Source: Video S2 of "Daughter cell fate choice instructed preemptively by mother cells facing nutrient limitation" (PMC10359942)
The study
The authors use live imaging and long-term tracking of single human hTERT-RPE1 cells (untransformed, immortalised retinal pigment epithelial cells) to ask how nutrient removal affects cell cycle progression and the choice between proliferation and quiescence.

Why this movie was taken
It checks the reporter line without nutrient removal. The legend says normal conditions; the text also cites it beside a serum starvation and re-feeding test, so the exact serum history is unsure. Two rows, labelled Quiescence and Proliferation, each follow one tracked cell kept in the centre, its nuclear region outlined in white. Columns: mKO2-Cdt1(30-120), red, high or rising in G1 and low or falling in S phase; DHB-mVenus (labelled DHB-Ven), green, a CDK2 activity sensor read as the cytoplasmic to nuclear ratio, higher ratio meaning more activity; histone H1.0-mMaroon1, magenta, marking nuclei and chromatin. One image every 15 min for 30 h; printed clock in h:min. No scale bar.

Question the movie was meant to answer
How do the location of the CDK2 sensor, the Cdt1 signal and the nucleus change over time in each tracked cell, and do the two rows differ?

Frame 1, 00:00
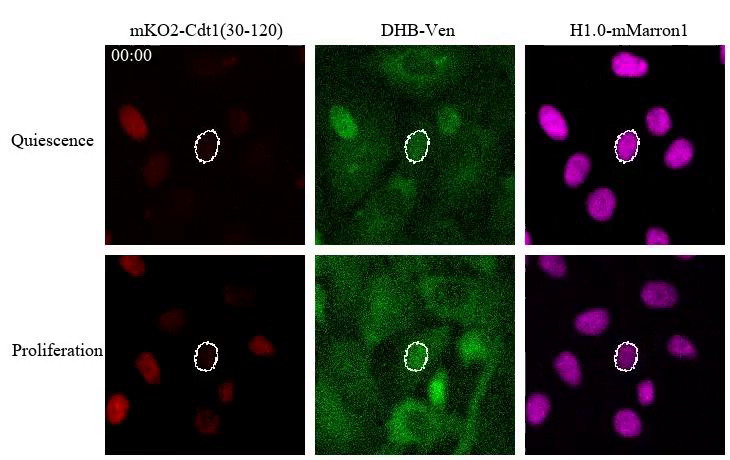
Each RPE1 cell decides after mitosis whether to build up CDK2 activity and replicate its DNA again, or to hold CDK2 low and rest in quiescence. In other work, unphosphorylated DHB sits in the nucleus, and cyclin-bound CDK2 phosphorylates it so that export wins and it moves to the cytoplasm. The Cdt1 fragment accumulates in G1 and is destroyed once S phase begins, so it should separate a waiting cell from a replicating one, while H1.0 shows the chromatin and any division. The movie tests whether these readouts distinguish two cells that take different paths.

Both tracked cells now have low CDK2 activity: DHB is about twice as bright in the nucleus as around it, to a similar degree in the two rows. Their chromatin is in smooth, compact interphase ovals, and Cdt1 is very faint. Low Cdt1 with nuclear DHB does not fit S phase well; probably both cells divided recently and have not yet rebuilt Cdt1, though that division is not shown. The neighbours are unsynchronised: one beside the quiescence cell combines strong Cdt1 with nuclear DHB, as in G1 or G0, while others have DHB-depleted nuclei ringed by brighter cytoplasm, indicating active CDK2. Nothing yet clearly predicts the two fates.

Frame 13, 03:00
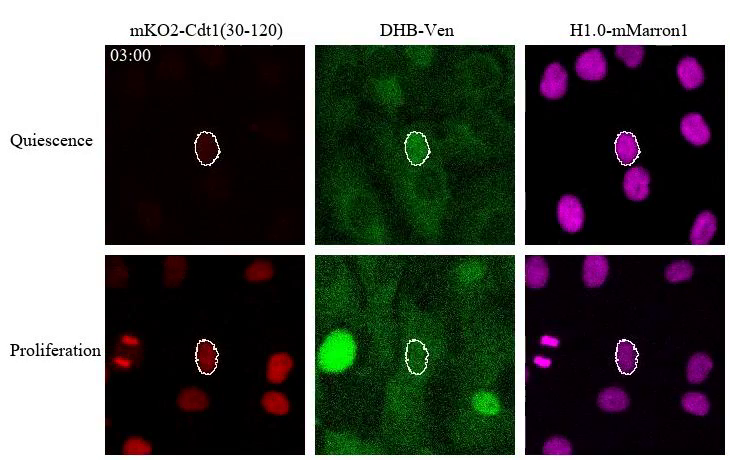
The two cells are separating in CDK2 activity while both still look to be in G1. In the proliferation cell, DHB stays concentrated in the nucleus for about the first 1.5 h, then fades there until by 02:30–03:00 the nucleus is no brighter than the cytoplasm. Cyclin-bound CDK2, probably with cyclin E at this stage, is therefore starting to phosphorylate the sensor and favour its export. Cdt1 climbs steadily in the same nucleus, so its destruction has not begun and S phase has probably not started. The quiescence cell keeps DHB nuclear, indicating low CDK2, and gains only a little Cdt1. Rising Cdt1 supports the guess that both cells were in early G1 at the start.

A neighbour of the proliferation cell is in anaphase, its chromatin split into two compact plates inside a rounded, DHB-bright cell, so this population is cycling. Cdt1-channel signal on those plates may be bleed-through rather than G1 accumulation.

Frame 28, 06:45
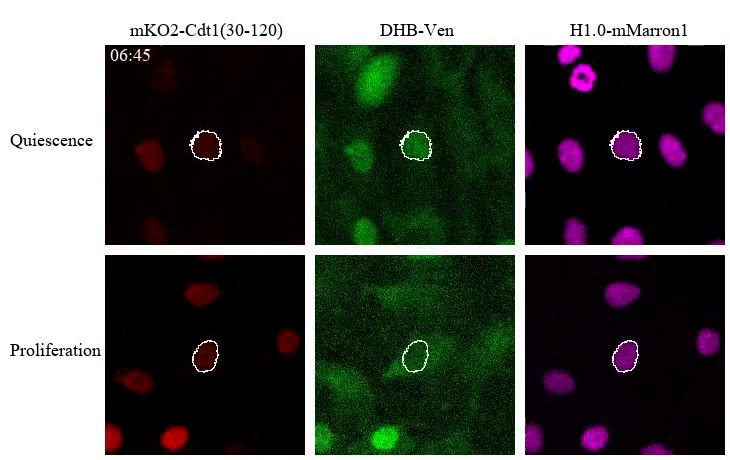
In the proliferation row, two cells pass in turn from late G1 towards S phase, because the outline changes cells. In the first cell Cdt1 peaks at 03:45–04:00 and is already falling by 05:15, about two hours after DHB began leaving its nucleus. At 05:30 the outline is almost certainly on a Cdt1-rich neighbour that had been migrating into contact: Cdt1 doubles in one step, while the dimmer original nucleus lies beside it and keeps fading. The new cell also lacks nuclear DHB, and its Cdt1 falls by about two thirds by 06:45, while several neighbours stay bright. In both cells CDK2 is active before Cdt1 is lost. That fits known biology: this fragment is a direct SCF-Skp2 substrate (PMC10958192), so its loss follows cyclin–CDK activity and can lag the first replication.

The quiescence row also changes cells, at 06:00. The rounder nucleus with dimmer H1.0 is a neighbour that already had nuclear DHB and low Cdt1 from about 05:00; the first cell, still DHB-nuclear and gaining Cdt1, now lies to its side. The two cells share a low-CDK2 state, so the row reads continuously, but the rounder nucleus is not one cell spreading.

Nearby, another cell has condensed its chromatin into a ring, as in prometaphase or metaphase viewed along the spindle, so neighbours still divide.

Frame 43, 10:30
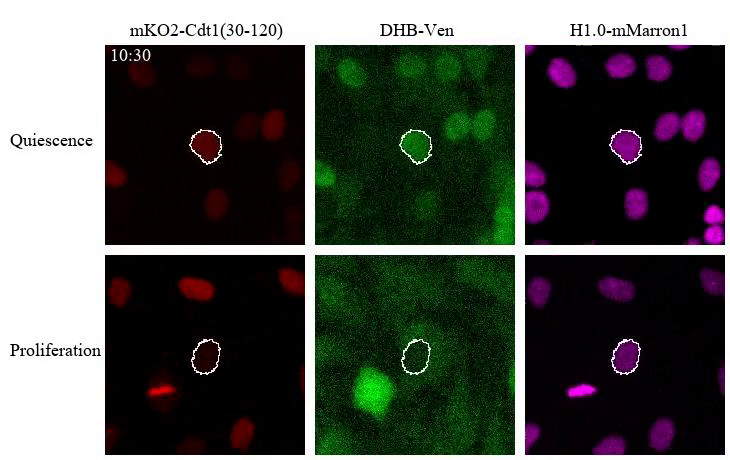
The cell now followed in the proliferation row looks committed to replication. Its Cdt1 drops to near background by about 07:15 while nearby nuclei remain bright, and does not return. DHB, still about level with its surroundings at 06:45, becomes clearly darker in the nucleus over the following hours, so CDK2 activity keeps building after Cdt1 is cleared. Smooth, uncondensed chromatin with Cdt1 destroyed and CDK2 active supports S phase, although DNA synthesis itself is not labelled.

The quiescence cell has moved the other way: Cdt1 rises steadily in its broad nucleus and DHB remains nuclear. This nucleus has kept CDK2 low for the roughly five hours it can be followed, and it probably keeps Cdt1 because no cyclin–CDK marks it for destruction. CDK inhibitors such as p21 or p27 may be holding CDK2 down, but neither is shown.

Below this cell, a neighbour divides: a compact plate at 07:15 becomes two small sister nuclei by 07:30. DHB first fills the two rounded bodies, is spread through the cells at 07:45–08:00, and is modestly nuclear by about 08:30, while Cdt1 stays faint. Early G1 in this line therefore looks like the state in which both rows began. By 10:30 a neighbour of the proliferation cell has a metaphase plate seen edge-on, with DHB filling the rounded cell, as expected once the nuclear envelope has broken down.

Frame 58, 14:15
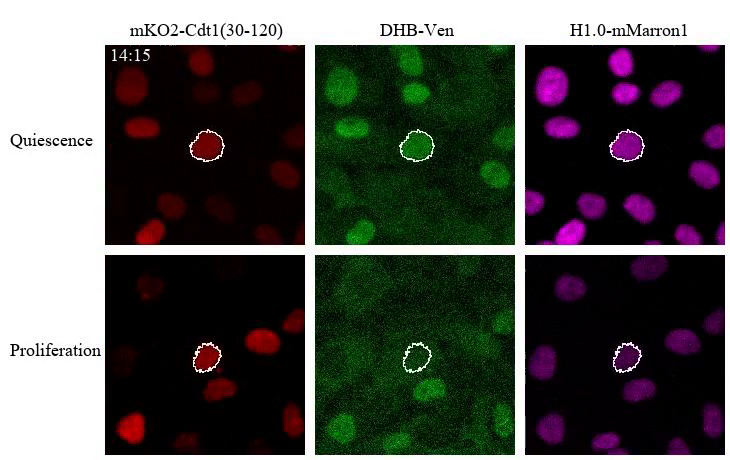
The proliferation row moves to another cell, one in an earlier G1 state. Until 11:30 the outlined nucleus is smooth, Cdt1-poor and DHB-depleted; at 11:45 the whole neighbourhood shifts and the outline lies on a neighbour with dimmer H1.0, moderate Cdt1 and clearly nuclear DHB. This neighbour was already in the field, so the returning Cdt1 is not a new G1 in the same lineage, and the ragged outline probably reflects its weak chromatin signal.

The cell left behind completes the path that its Cdt1 loss predicted. Its nucleus stays DHB-dark after the switch, reaches a compact metaphase plate in a rounded, DHB-bright cell at 13:00, and has divided by about 13:15–13:30, some 6.5 h after its Cdt1 fell.

The newly followed cell activates CDK2 under observation. DHB is about twice as bright in the nucleus as around it until 13:00, then drops to level with its surroundings by 13:45–14:15, while Cdt1 goes on rising. CDK2 is therefore active with Cdt1 not yet destroyed, as in late G1.

The quiescence cell keeps gaining Cdt1 with DHB nuclear, prolonging its low-CDK2 state. Just above it, two compact, DHB-nuclear, probably newborn nuclei appear by 13:30, so its surroundings still permit division.

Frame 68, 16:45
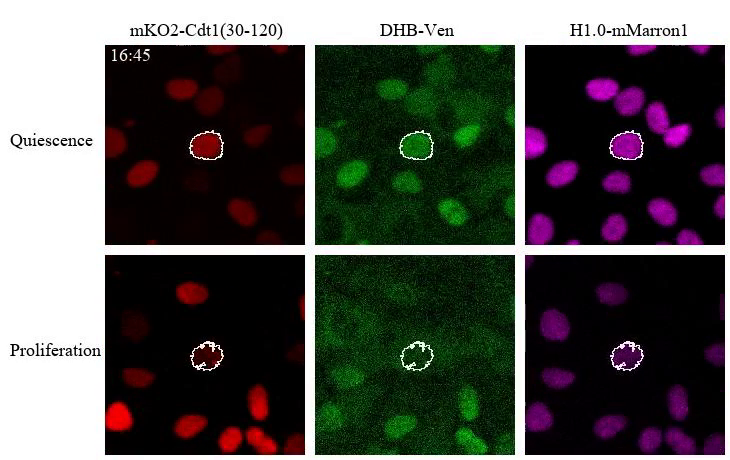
The cell followed since 11:45 now appears to pass from G1 into S phase. Cdt1 stays strong in its nucleus until about 15:30, then drops by more than half to be faint at 16:45, while neighbouring nuclei stay bright. DHB left this nucleus around 13:00–13:45, so CDK2 activity precedes Cdt1 loss by about two hours, probably because cyclin–CDK activity must build up before SCF-Skp2 clears the fragment. The first cell of this row showed a similar delay before its own Cdt1 fell. This is not a second S phase of one lineage: the earlier Cdt1 losses belonged to other cells that carried the outline before.

The quiescence cell holds Cdt1, which is still slowly rising, with DHB nuclear, so CDK2 has stayed low for more than ten hours in this nucleus. A compact, DHB-nuclear neighbour, one of the probable newborns, slides past it without any visible change in its state. Another small, Cdt1-poor, DHB-nuclear nucleus, probably also newborn, moves in close by.

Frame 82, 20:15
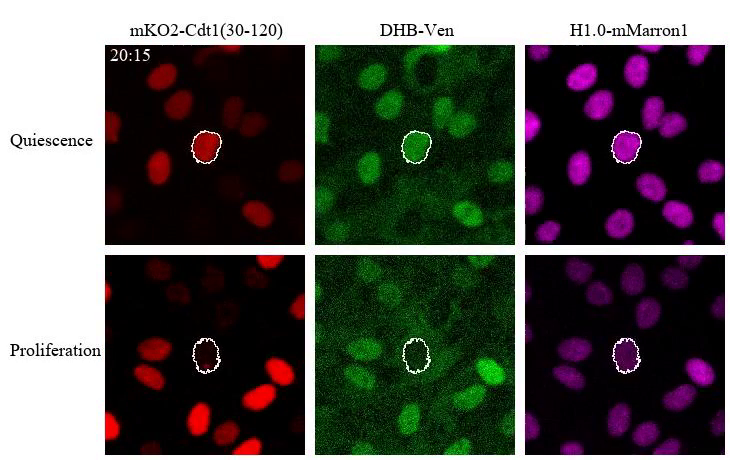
The two tracked cells are now stable in opposite states. The proliferation cell sustains CDK2 activity: DHB becomes steadily darker in its nucleus than around it, and the last Cdt1 fades to near background by about 17:30 and does not return. With smooth, uncondensed chromatin this fits S phase, possibly moving toward G2, which these reporters cannot separate.

The quiescence cell still keeps DHB nuclear, some 14 h after this nucleus came under the outline, and its Cdt1 brightens further, as expected if the fragment is made but not marked for destruction. A neighbour just above shows the opposite by 20:15, with a DHB-dark, Cdt1-negative nucleus in brighter cytoplasm, so CDK2 can still be active nearby. The small, probably newborn nucleus slides around the tracked one, keeping DHB nuclear and gaining a little Cdt1, as in early G1.

Beside the proliferation cell, a neighbour goes from an interphase nucleus at 16:45 through clumped chromatin at 17:00 to separated chromatin plates at 17:15. Visible mitosis is therefore short enough in these cells to span only two or three frames.

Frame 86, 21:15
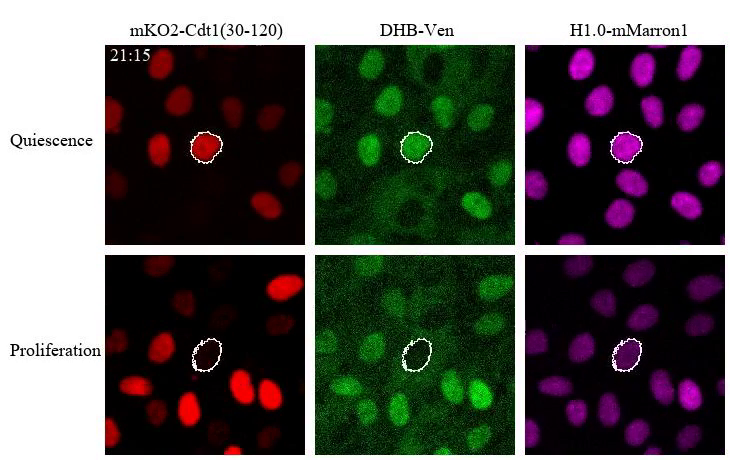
Neither tracked cell changes state over this hour, so both are being held in place. In the proliferation cell, CDK2 remains active: DHB stays excluded from the nucleus, Cdt1 remains near background and the chromatin is smooth, with no sign of condensation. Only about 4.5 h have passed since Cdt1 fell, and S phase in RPE1 cells usually lasts longer, so it is probably still replicating. A small Cdt1-channel speck over its nucleus is outside it by 21:15, so it is probably a cytoplasmic granule rather than returning Cdt1.

The quiescence cell keeps both DHB and Cdt1 high in its nucleus, as expected if CDK2 is too low to export one or mark the other for destruction. Two low-Cdt1, DHB-nuclear neighbours, touching at 20:15, move apart without turning CDK2 on. Below the tracked cell, a Cdt1-negative neighbour has a DHB-dark nucleus in brighter cytoplasm, so cells sharing the same medium still differ in CDK2 activity.

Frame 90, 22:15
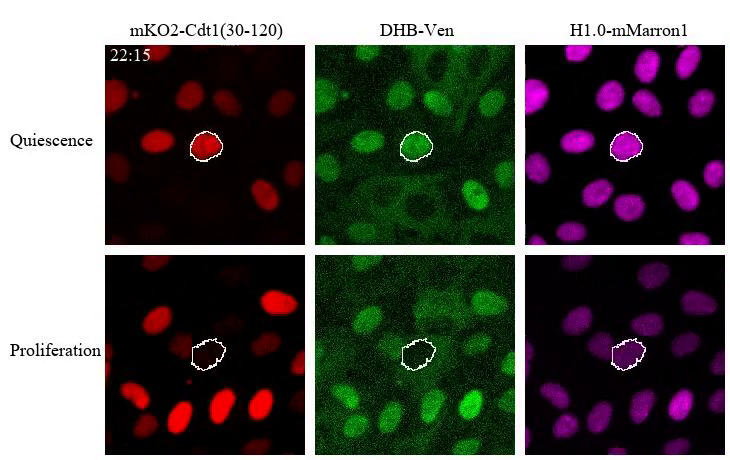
The two tracked cells hold their opposite CDK2 states for another hour, even as the cells around them keep migrating. In the proliferation cell, DHB stays excluded and Cdt1 stays near background about 5.5 h after its fall. Its chromatin is uncondensed, which fits continuing S phase or early G2, with no sign of mitotic entry. A weakly Cdt1-positive neighbour migrates until its nucleus touches this one. The flattened outline there is probably the contact boundary rather than a real shape change. Such contacts could cause a tracking switch, but here the two reporters keep the cells distinct. DHB fades somewhat in that neighbour's nucleus, so it may be starting to activate CDK2, though the signal is noisy.

The quiescence cell retains nuclear DHB and Cdt1, so the low-CDK2 state of this nucleus has now lasted more than 16 h. Just below, two Cdt1-negative nuclei slide past each other; at least one remains clearly DHB-dark, so CDK2 activity there outlasts the rearrangement.

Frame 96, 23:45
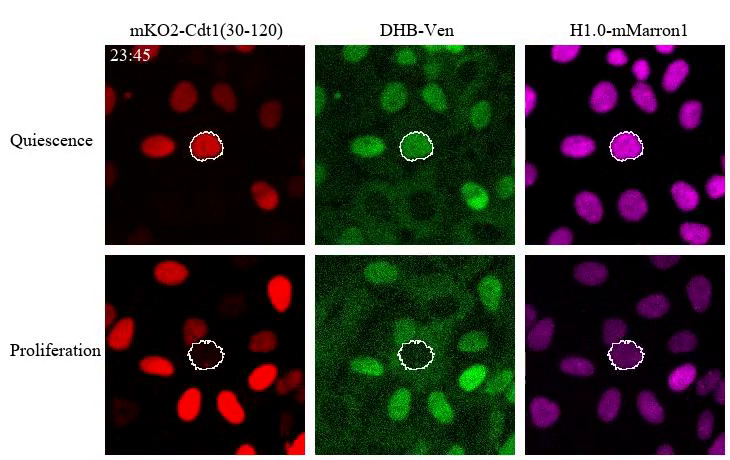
A neighbour just above the quiescence cell divides while the tracked cell stays arrested, so the arrest is the tracked cell's own decision and not a block on the whole culture. The neighbour's nucleus was still uncondensed and DHB-dark at 22:30. It forms a compact metaphase plate by 22:45, inside a rounded, DHB-bright cell, and splits into sister plates by 23:00. By 23:45 there are two small, Cdt1-poor daughter nuclei, and DHB is nuclear again in at least one, probably because CDK activity collapses at mitotic exit. The tracked cell keeps Cdt1 high; its nuclear DHB looks slightly weaker but still exceeds the cytoplasm, so this is not clear CDK2 activation.

The proliferation cell still excludes DHB, lacks Cdt1 and shows no condensation, as in S or G2. Its touching neighbour slides round it, gaining Cdt1 and keeping some nuclear DHB, so my earlier suggestion that this neighbour was activating CDK2 now looks weaker; it is probably still in G1.

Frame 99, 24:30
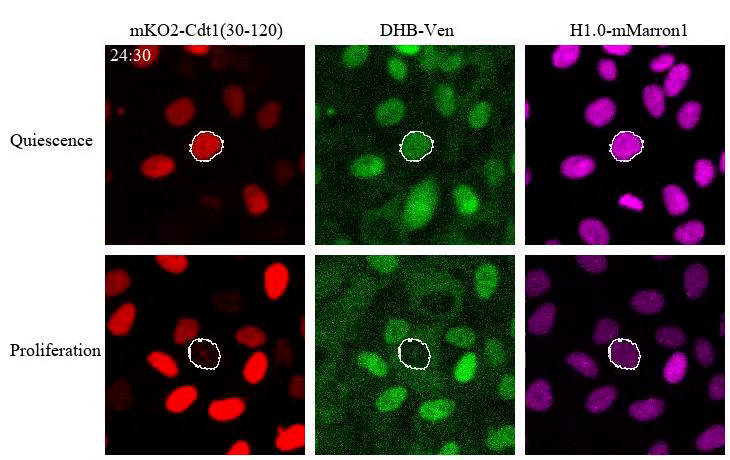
A second neighbour of the quiescence cell enters mitosis, showing what the high-CDK2, low-Cdt1 state can lead to. This neighbour, below the tracked cell, was one of the two Cdt1-negative nuclei described earlier. At 24:00 it still excludes DHB; by 24:15 the dark nucleus is hard to make out although its chromatin is uncondensed, and by 24:30 the chromatin is a compact, plate-like bar in a DHB-bright cell. The envelope has probably broken down, letting DHB mix through a rounding cell. The faint Cdt1-channel signal on the bar is probably bleed-through or concentrated residual signal, not a new G1.

The quiescence cell keeps Cdt1 high and DHB strongly nuclear: the signal dims a little further, but the cytoplasm dims with it, so the balance between nucleus and cytoplasm holds and CDK2 has not switched on. The proliferation cell still excludes DHB with uncondensed chromatin nearly 8 h after its Cdt1 fell, fitting late S or G2. Its touching neighbour keeps Cdt1 and nuclear DHB, consistent with G1.

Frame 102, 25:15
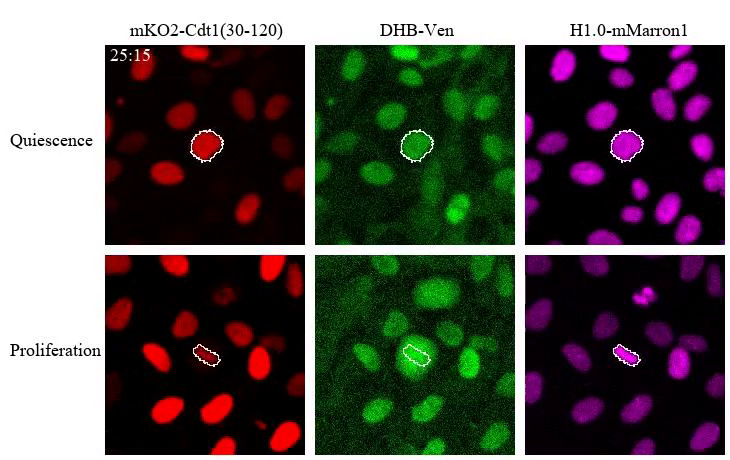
The proliferation cell has entered mitosis, confirming that its long DHB-excluded, Cdt1-negative state was S and then G2. It still excludes DHB at 24:45. By 25:00 DHB fills the nuclear region although the chromatin is barely condensed, probably because the envelope is opening, or import is rising just before it does. By 25:15 H1.0 forms a compact, metaphase-like plate in a rounded, DHB-bright cell, so DHB location no longer reports CDK2 activity. Weak Cdt1-channel signal on the plate is probably bleed-through or concentrated residue. A nearby cell also goes from a DHB-dark nucleus to clumped chromatin, as in prometaphase.

About 9 h separate Cdt1 loss from this mitosis, against roughly 6.5 h in the cell that left the outline at 11:45 and divided around 13:00. Other work puts S phase at 7.6–10.1 h and G2 at 3.4–4.0 h across RPE1 and two other human lines (PMC6423720), so this fragment probably disappears some way into S phase.

The quiescence cell keeps nuclear DHB and strong Cdt1, while the neighbour below it separates its chromatin by 24:45, leaving two small, Cdt1-poor daughter nuclei.

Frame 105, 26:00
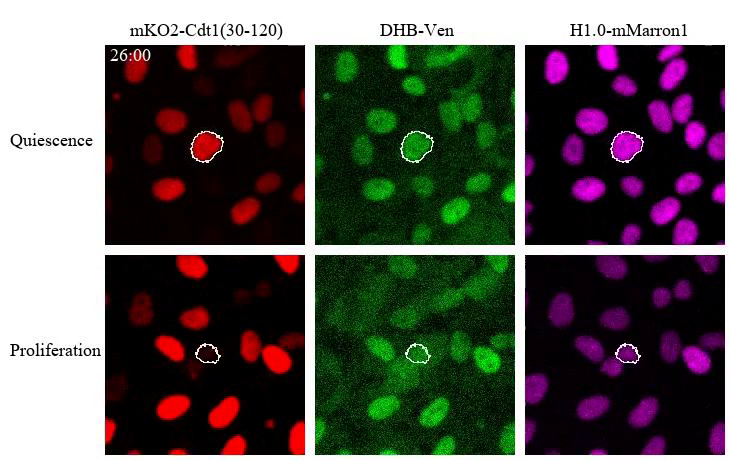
The proliferation cell completes mitosis and its daughters re-form nuclei, closing the cycle that the quiescence cell never entered. By 25:30 its chromatin has separated into two compact masses within DHB-bright, still compact cell bodies, so anaphase took under 15 min. From 25:45 the tracked daughter's nucleus expands and its H1.0 dims as the chromatin decondenses; its sister lies close by. DHB in the tracked nucleus is at best slightly above its surroundings by 26:00, so the daughter's CDK2 state is not yet readable. The weak Cdt1-channel signal fades as the chromatin spreads, supporting bleed-through or concentrated residue. The nearby prometaphase cell divides too, and all four newborn nuclei are Cdt1-poor.

The quiescence cell keeps strong Cdt1 and nuclear DHB. Below it, the newborn pair shows modest nuclear DHB and little Cdt1, as expected in early G1.

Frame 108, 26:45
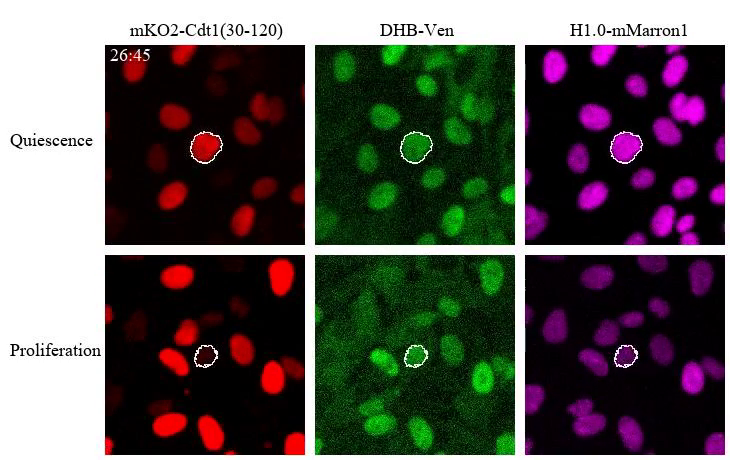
The proliferation cell's daughters have reset to low CDK2 activity, so the new cycle begins in early G1. DHB becomes distinctly nuclear in the tracked daughter by 26:15, having been unreadable at 26:00, probably because mitotic cyclins have been destroyed and phosphatases have stripped the sensor, letting import win. Cdt1 stays faint, as expected before it has been rebuilt. The sister moves away and also gains nuclear DHB by 26:30, as do the two daughters of the neighbour that divided at about the same time. Low CDK2 just after division does not reveal whether these cells will cycle again or rest: the quiescence track began in much the same way.

The quiescence cell keeps strong Cdt1 and strongly nuclear DHB. Further below it, another neighbour condenses its chromatin by 26:15, forms a compact bar by 26:30 and separates it into two masses by 26:45. The culture therefore still supports division while the tracked cell stays arrested.

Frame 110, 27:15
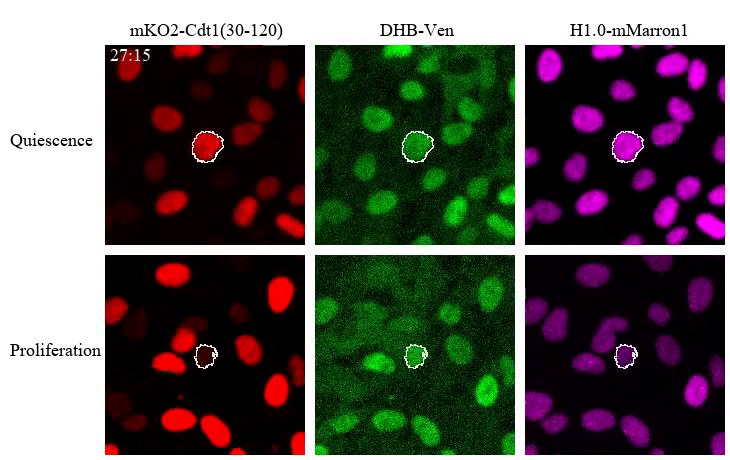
The system mostly holds steady, with the newborn daughter still in its low-CDK2 window. About two hours after its metaphase, the tracked proliferation daughter keeps DHB strongly nuclear and Cdt1 low, though slightly above its level at 26:00. This fits early G1: cyclin-bound CDK2 is too low to drive export, and the Cdt1 fragment is only starting to accumulate. Its sister, now a small nucleus further off, shows the same pattern, so neither has visibly committed to a new cycle or to rest.

The quiescence cell keeps strong Cdt1 and strongly nuclear DHB, so this nucleus has now held CDK2 low for more than 21 h. Two overlapping neighbours of this cell migrate apart without condensing their chromatin, so this is cell movement, not division. Once separated, one shows moderate Cdt1 with nuclear DHB, while the other has weaker Cdt1 and little nuclear DHB, suggesting that it has more CDK2 activity. Adjacent cells thus keep their own CDK2 states even as they slide past one another.

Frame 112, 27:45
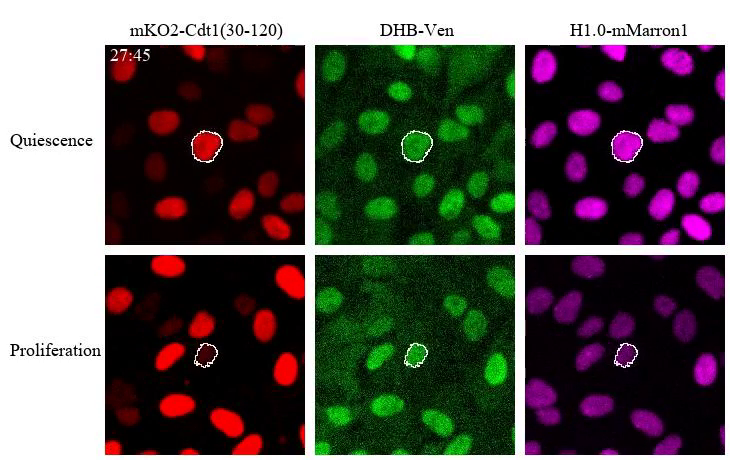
The tracked daughter in the proliferation row is still in its early-G1 window, with no visible move toward either fate. At about two and a half hours after metaphase, DHB remains strongly nuclear, so CDK2 is still too low to drive export, while Cdt1 is low but inching up. Its sister matches it.

Just beside this daughter, what looked like one bent nucleus resolves into two migrating apart, with opposite Cdt1 levels. They had only overlapped: the Cdt1-poor one is a daughter of the neighbour that divided around 25:30, and it slid against an older, Cdt1-rich nucleus. The newborn keeps some DHB in the nucleus, as in early G1. The Cdt1-rich one shows little nuclear DHB, so it probably already has CDK2 activity before Cdt1 destruction, the same state as the first cell of this row around 03:30–04:00.

The quiescence cell holds strong Cdt1 and strongly nuclear DHB, so its low-CDK2 state persists while neighbours rearrange around it.

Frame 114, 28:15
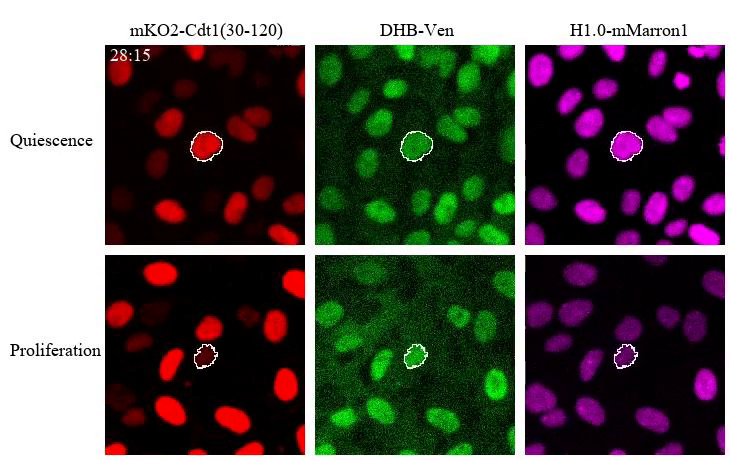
A neighbour of the quiescence cell, up near the edge of its field, passes through mitosis in about half an hour, so cells in the same culture are still dividing 28 h in. At 27:45 its chromatin is mottled, as in prophase, and DHB is spread through the cell with no distinct nucleus, probably because the envelope is opening. By 28:00 the chromosomes form a compact plate in a rounded, DHB-bright cell, and by 28:15 two compact masses lie in separate DHB-bright bodies. The quiescence cell keeps strong Cdt1 and strongly nuclear DHB throughout, so its arrest remains its own.

The tracked proliferation daughter, three hours after metaphase, still has nuclear DHB but is now rebuilding Cdt1, which has risen by more than half since 26:45. It is therefore advancing through early G1 with CDK2 low and its fate open. The Cdt1-rich nucleus beside it still shows almost no nuclear DHB, supporting the reading that CDK2 is already active there while Cdt1 has not yet been destroyed.

